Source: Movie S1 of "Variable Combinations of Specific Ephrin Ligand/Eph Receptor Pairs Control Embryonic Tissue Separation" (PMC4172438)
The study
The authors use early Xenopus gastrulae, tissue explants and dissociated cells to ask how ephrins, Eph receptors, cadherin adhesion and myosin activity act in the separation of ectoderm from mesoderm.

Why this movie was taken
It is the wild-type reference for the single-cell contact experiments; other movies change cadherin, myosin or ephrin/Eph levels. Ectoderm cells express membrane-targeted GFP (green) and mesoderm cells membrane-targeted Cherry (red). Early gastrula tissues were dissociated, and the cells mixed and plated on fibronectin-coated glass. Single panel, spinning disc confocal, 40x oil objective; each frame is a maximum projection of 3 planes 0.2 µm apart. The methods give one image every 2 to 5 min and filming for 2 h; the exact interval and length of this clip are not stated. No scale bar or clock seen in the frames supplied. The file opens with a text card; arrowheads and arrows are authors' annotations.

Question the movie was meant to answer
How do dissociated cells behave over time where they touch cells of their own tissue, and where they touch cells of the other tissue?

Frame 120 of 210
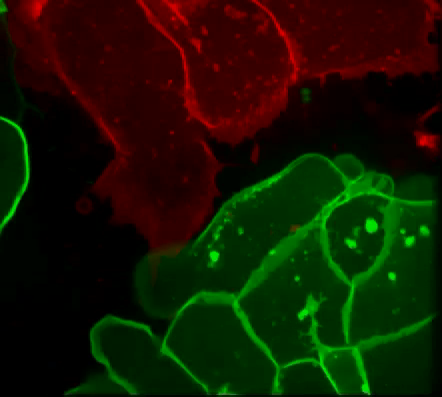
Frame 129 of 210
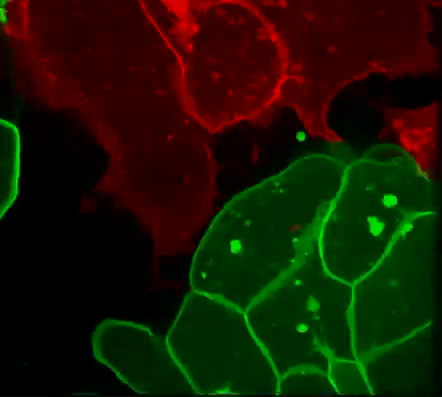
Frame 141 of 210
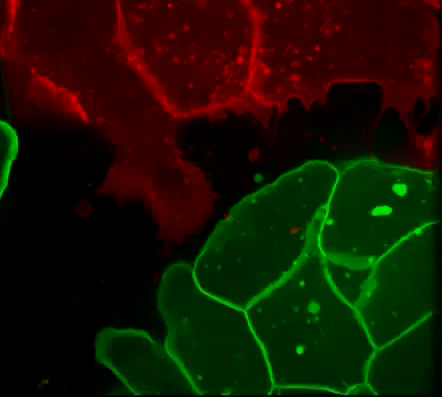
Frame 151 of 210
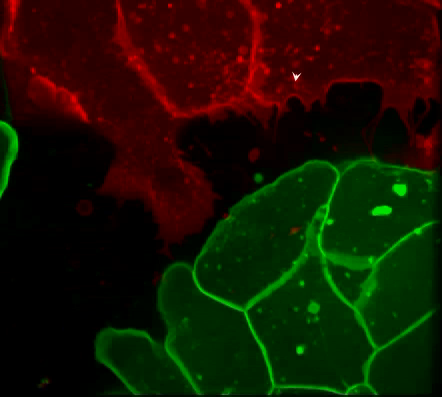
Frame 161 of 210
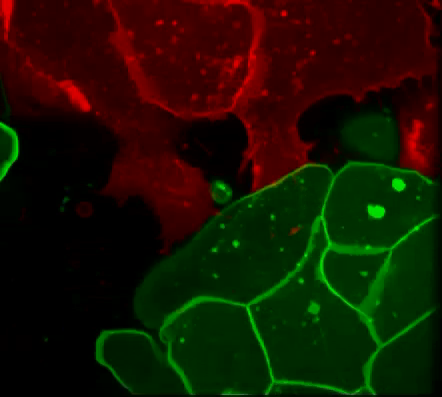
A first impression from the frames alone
The ectoderm peak cell alternates between a spread lamella and a taut dome on nearly every image, even where it faces little or no mesoderm. Seen: the cell is spread with a broad faint lamella at 113-120, domed at 125-129, spread at 131-137, domed at 141-151, spread at 161-179, domed at 181-185, and spread again at 191-209. Much of the lamella reaches over open glass or along an ectoderm neighbour rather than onto mesoderm. Inference: part of the attachment-detachment cycle may be an intrinsic protrusion-collapse rhythm in the ectoderm cell, with heterotypic contact following it rather than triggering each collapse. At one image per turn the rhythm is undersampled, so its true period could be shorter. The notes treated each collapse as a separate event.

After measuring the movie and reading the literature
Ectoderm cell swells and collapses over open glass
One frog ectoderm cell at the edge of its group pushes out and withdraws a large smooth bulge three times over mostly empty glass, probably the normal blebbing already described for these cells by the same laboratory, although two of the three withdrawals began while the cell touched mesoderm somewhere.

The movie holds thirteen acquired images, so this finding is one cell in eight images, with three collapses. The shape change is real. The lower-left flank reaches 138, 89, 122, 86, 149, 91, 148 and 126 pixels, and this does not follow the sharpness of interior junctions or of a fixed speck.

The evidence that would decide the cause is missing. No file shows a wild-type ectoderm edge without mesoderm, and images come about 4 minutes apart. A rhythm is not shown either: eight random values alternate this strictly in 7% of draws, and the cell was chosen after looking.

Contact gives a mixed answer. The bulge itself lies over open glass, with 0-2% of it on red in images 6-13. Yet the cell as a whole touches mesoderm at the start of two of three collapses; only the collapse from image 8 to 9 begins free, 8 pixels away. More contact tends to precede a fall in reach (rho -0.45, p=0.31), the direction expected if contact triggers collapse. On the other side, the cell spreads from image 11 to 12 after touching mesoderm, and prolonged contact in images 1-5 produced no large collapse. Reach before and after mesoderm left the flank does not differ significantly (p=0.11).

The projection is better called a bleb than a lamella. It is smooth and round, image 5 shows nested membrane arcs, and its far part holds no granules in five of five extended images, where about eight would be expected from the body's density. Without actin or height data this remains an inference from shape. The ectoderm neighbour clearly advances in only one of three withdrawals, so turn-taking is not claimed. In one blebbistatin cell a protrusion grows and stays, but Eph repulsion also needs myosin, so that does not choose between causes.

The source paper describes cycles between tissues only. Figure 5A prints two images with the bulge, without comment; Text S1 and Figure S5 add nothing. Later work from the same laboratory describes the behaviour: ectoderm cells on fibronectin carry large blebs pushed around the cell, at the edge only in groups, with no mesoderm, and Rho-kinase inhibition stops it. Another paper says ectoderm cells characteristically bleb and mesoderm cells do not.

So the reader saw the shape changes correctly, and an intrinsic origin is likely from published work rather than proven here. What is left as new is small: whether blebbing affects detachment counts. One cell cannot say, and the ephrin/Eph depletion experiments still support contact signalling as a cause of detachment.

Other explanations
1. Contact-triggered Eph/ephrin collapse as main cause, about 15%. For: 2 of 3 collapses start in contact; rho -0.45 between contact and next change (p=0.31); brief touches in the unseen minutes possible. Against: 1 of 3 starts without visible contact; in image 10 the contact is on the cell's upper face, not the lobe; image 11-12 is a spread (91 to 148) although the cell touches red; long contact in images 1-5 brings no large collapse.
2. Lamella with its own protrusion-collapse rhythm, about 8%. For: flat, near the glass. Against: round outline, arcs, no granules, published lack of ectoderm spreading on fibronectin; alternation not significant.
3. Focus change as sole cause, about 2%. For: 3 planes cover about 0.4 µm. Against: no link with sharpness; neighbour advances while this cell withdraws in image 9.
4. Pushing by the ectoderm neighbour: compatible with the others; measured in 1 of 3 withdrawals.

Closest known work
Nearest: PMC7815211 (opened). Same: dissociated Xenopus gastrula ectoderm on low fibronectin makes large blebs pushed around the cell, only at the edge in groups, with no mesoderm. Differs: no mesoderm beside the cell and no link to detachment counts in the passages read. Left as new: at most where and when such blebs occur beside mesoderm, in one cell.
PMC5537356 (opened): single ectoderm cells characteristically bleb, mesoderm cells do not; ectoderm stiffer; detachment assay at 3.75 min. Differs: no bleb time course in the passages read.
PMC3046958 (opened): contact triggers repulsion; detached cells then emit protrusions and reattach. Supports the contact rival.
PMC5799360 (opened): mesoderm sheet protrusions; less close.
PMC3989058 (search abstract only): bleb mechanics.

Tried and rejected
Automatic watershed failed on the dim lobe; hand-seeded segmentation used. Red ring on the glass too dim as a focus marker. Periodicity: not significant. Contact against reach: rho -0.34, p=0.26 over 13 images and +0.46, p=0.26 over images 6-13; distance against reach -0.03 and -0.41, both not significant. Turn-taking with the neighbour dropped: 1 of 3 by measurement. The earlier statement that the cell was largely free of mesoderm before collapse was narrowed after a check.

